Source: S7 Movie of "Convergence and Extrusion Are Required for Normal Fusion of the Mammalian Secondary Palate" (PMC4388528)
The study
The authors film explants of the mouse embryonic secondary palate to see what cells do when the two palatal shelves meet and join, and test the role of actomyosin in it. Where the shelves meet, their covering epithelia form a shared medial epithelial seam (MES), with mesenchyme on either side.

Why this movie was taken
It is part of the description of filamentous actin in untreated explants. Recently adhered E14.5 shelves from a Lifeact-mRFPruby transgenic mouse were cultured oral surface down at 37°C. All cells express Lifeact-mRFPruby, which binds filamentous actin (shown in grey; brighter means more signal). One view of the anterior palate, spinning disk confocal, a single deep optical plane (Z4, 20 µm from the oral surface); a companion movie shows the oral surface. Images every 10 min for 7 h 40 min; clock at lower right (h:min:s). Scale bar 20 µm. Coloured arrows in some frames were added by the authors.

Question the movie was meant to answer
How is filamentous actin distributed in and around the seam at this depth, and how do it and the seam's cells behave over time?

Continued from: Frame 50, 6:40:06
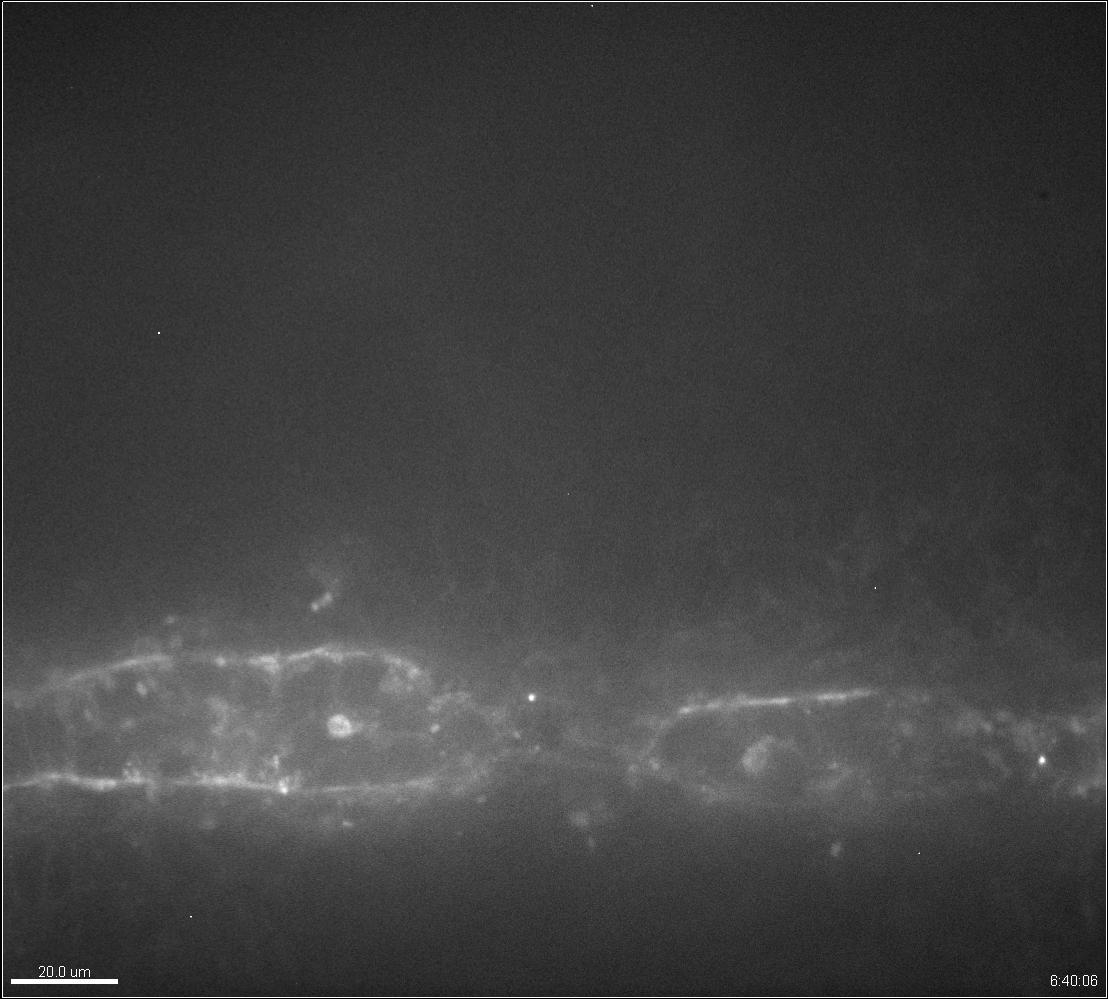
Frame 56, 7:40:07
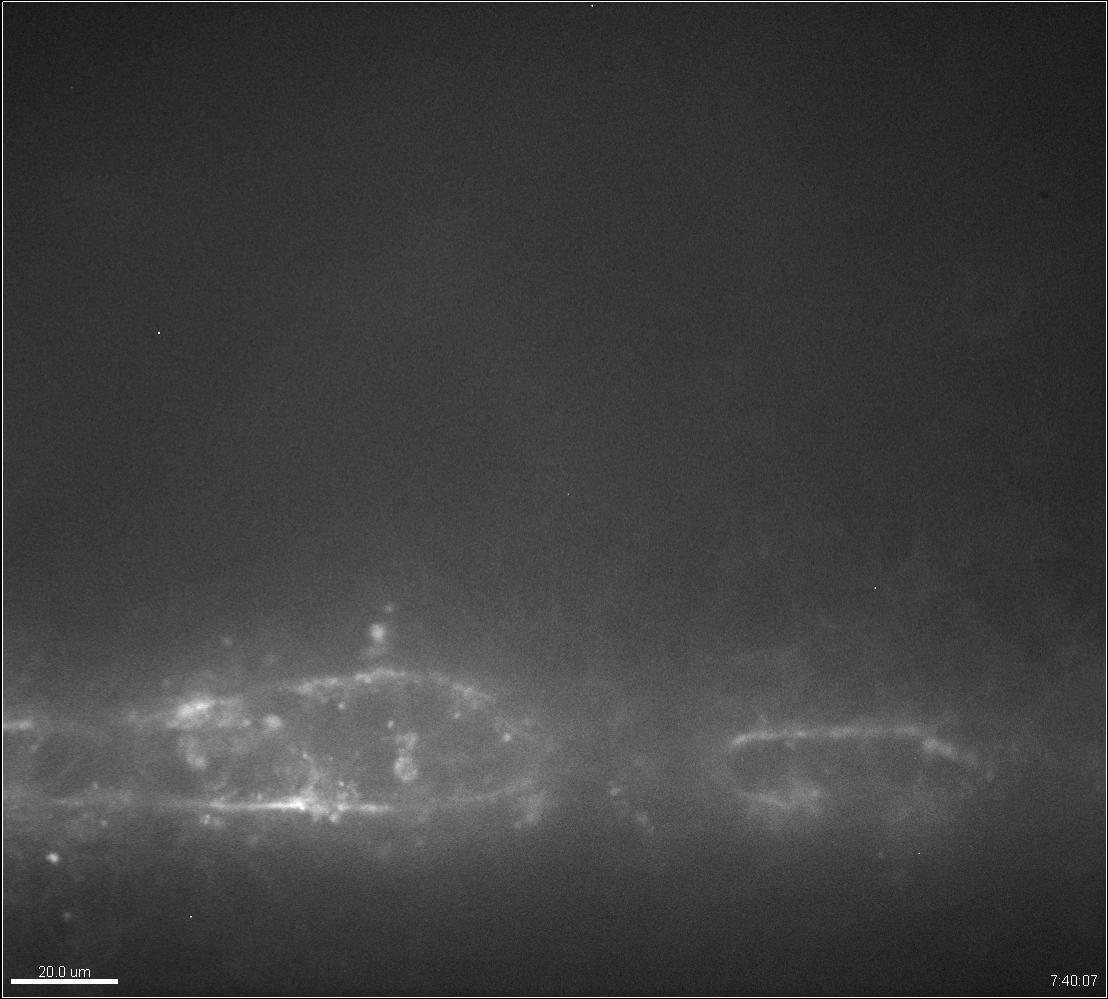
The deep part of the seam is being reduced to smaller islands, so the epithelium is being cleared piecemeal at this depth. The gap at the original break widens from about 26 to 35 µm as the far island moves away faster than its neighbour. That island thins from about 18 to 13 µm, its cable bends round the outer end, and the puncta beyond disappear by 7:40, making a second break likely in this plane, although the next stretch has largely left the field. Contraction of its margin probably helps compact it, though cell loss or tilt would do the same. The islands are not detached bodies: at 5 µm depth in the same explant the companion movie shows a continuous seam over the first gap at 7:40, so removal is deeper here than it is complete.

The broad island stays near 25 µm wide but redistributes its actin. From 7:20, actin condenses on one margin and then spreads into a lobed cluster, while the opposite cable brightens over a shorter stretch. These flank a narrower, weakly outlined region at the island's far end, possibly the next pinch.

The ring-like body breaks up from 7:00 and reappears lobed, as a trapped corpse might; the far island's body fades by 7:20. Neither is seen to exit. Actin remodelling accompanies the breakage here, but contractile force remains inferred.

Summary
The palatal shelves fuse by removing the epithelium they share, so that mesenchyme can become continuous. At 0:00 the epithelium is several cells thick, with dense actin bundles, probably the two leading edges, flanking its core and cortical actin outlining cells. By 0:50 most of this network has left the plane and the seam is narrower; the same network is in focus at 5 µm depth at 0:40, so tissue is passing toward the oral surface or the explant is shifting. Between 1:20 and 2:20 an actin-dense body grows, reshapes and disappears beneath a site the authors mark as extruding at 5 µm depth. By 3:40 actin lines both margins of the broad part as smooth cables, and a pinch has formed. The neck thins by 4:40, its last spanning actin line is lost during the next hour, and by 5:50 the seam is split in this plane. The split does not reseal: by 7:40 the gap is about 35 µm and the far island is thinner. Nearer the oral surface the seam is still continuous above it. Marginal contraction probably compacts the islands, but cell loss or tilt could contribute.

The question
The movie answers this partly. It is clear on distribution in this plane: actin is seen first as core bundles and cell borders (0:00), then as cables along the seam–mesenchyme boundary (1:50, 3:40), which persist around islands but become patchy (5:50, 7:40). The early part of that change mixes remodelling with a change of tissue level. Mesenchymal actin stays faint throughout. It is also clear that the deep seam narrows, pinches and breaks (3:40, 5:50, 7:40), while companion movies of the same explant at 5 µm and at the oral surface show it unbroken at 7:40; whether the islands also connect below is unknown. It is weaker on individual cells: the body at 1:50 is probably extruding toward the oral surface, but its cell is not followed between planes. Lifeact does not report myosin or tension, so contraction is inferred. In the blebbistatin companion at this depth the authors report that the seam thins without fusing over 8 h, which supports a need for non-muscle myosin II, although that is another explant with a different starting shape. Other work finds actin enriched along the edges of epithelial trails, and a need for actomyosin contractility, as this seam clears (PMC9188751).

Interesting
1. The neck's marginal actin fragments before the break, and the far tip then draws back only a few micrometres. Cells may separate after local tension has fallen, rather than by a cable snapping, or withdraw toward the epithelium still joined above. Confidence is moderate for the order, low for the mechanism. Test: laser-cut cables at the neck and on the flanks, and compare recoil in z-stacks with myosin imaged.

2. Round bodies stay within the islands for an hour or more, often fragmenting, while others appear in nearby mesenchyme. Some dying cells may be retained deep in the seam rather than extruded, and their debris may pass into mesenchyme. Other work saw deep islands bleb and disappear by apparent death (PMC9188751). Confidence is low to moderate. Test: combine a live caspase reporter, an epithelial lineage label and a macrophage marker in z-stacks.

3. A dense actin node with radiating strands forms beside the neck around 4:00 and disperses by 5:30, as that margin smooths. It could be a transient contraction site or a multicellular rosette. Confidence is low. Test: image membranes and myosin every minute, with and without a myosin inhibitor.

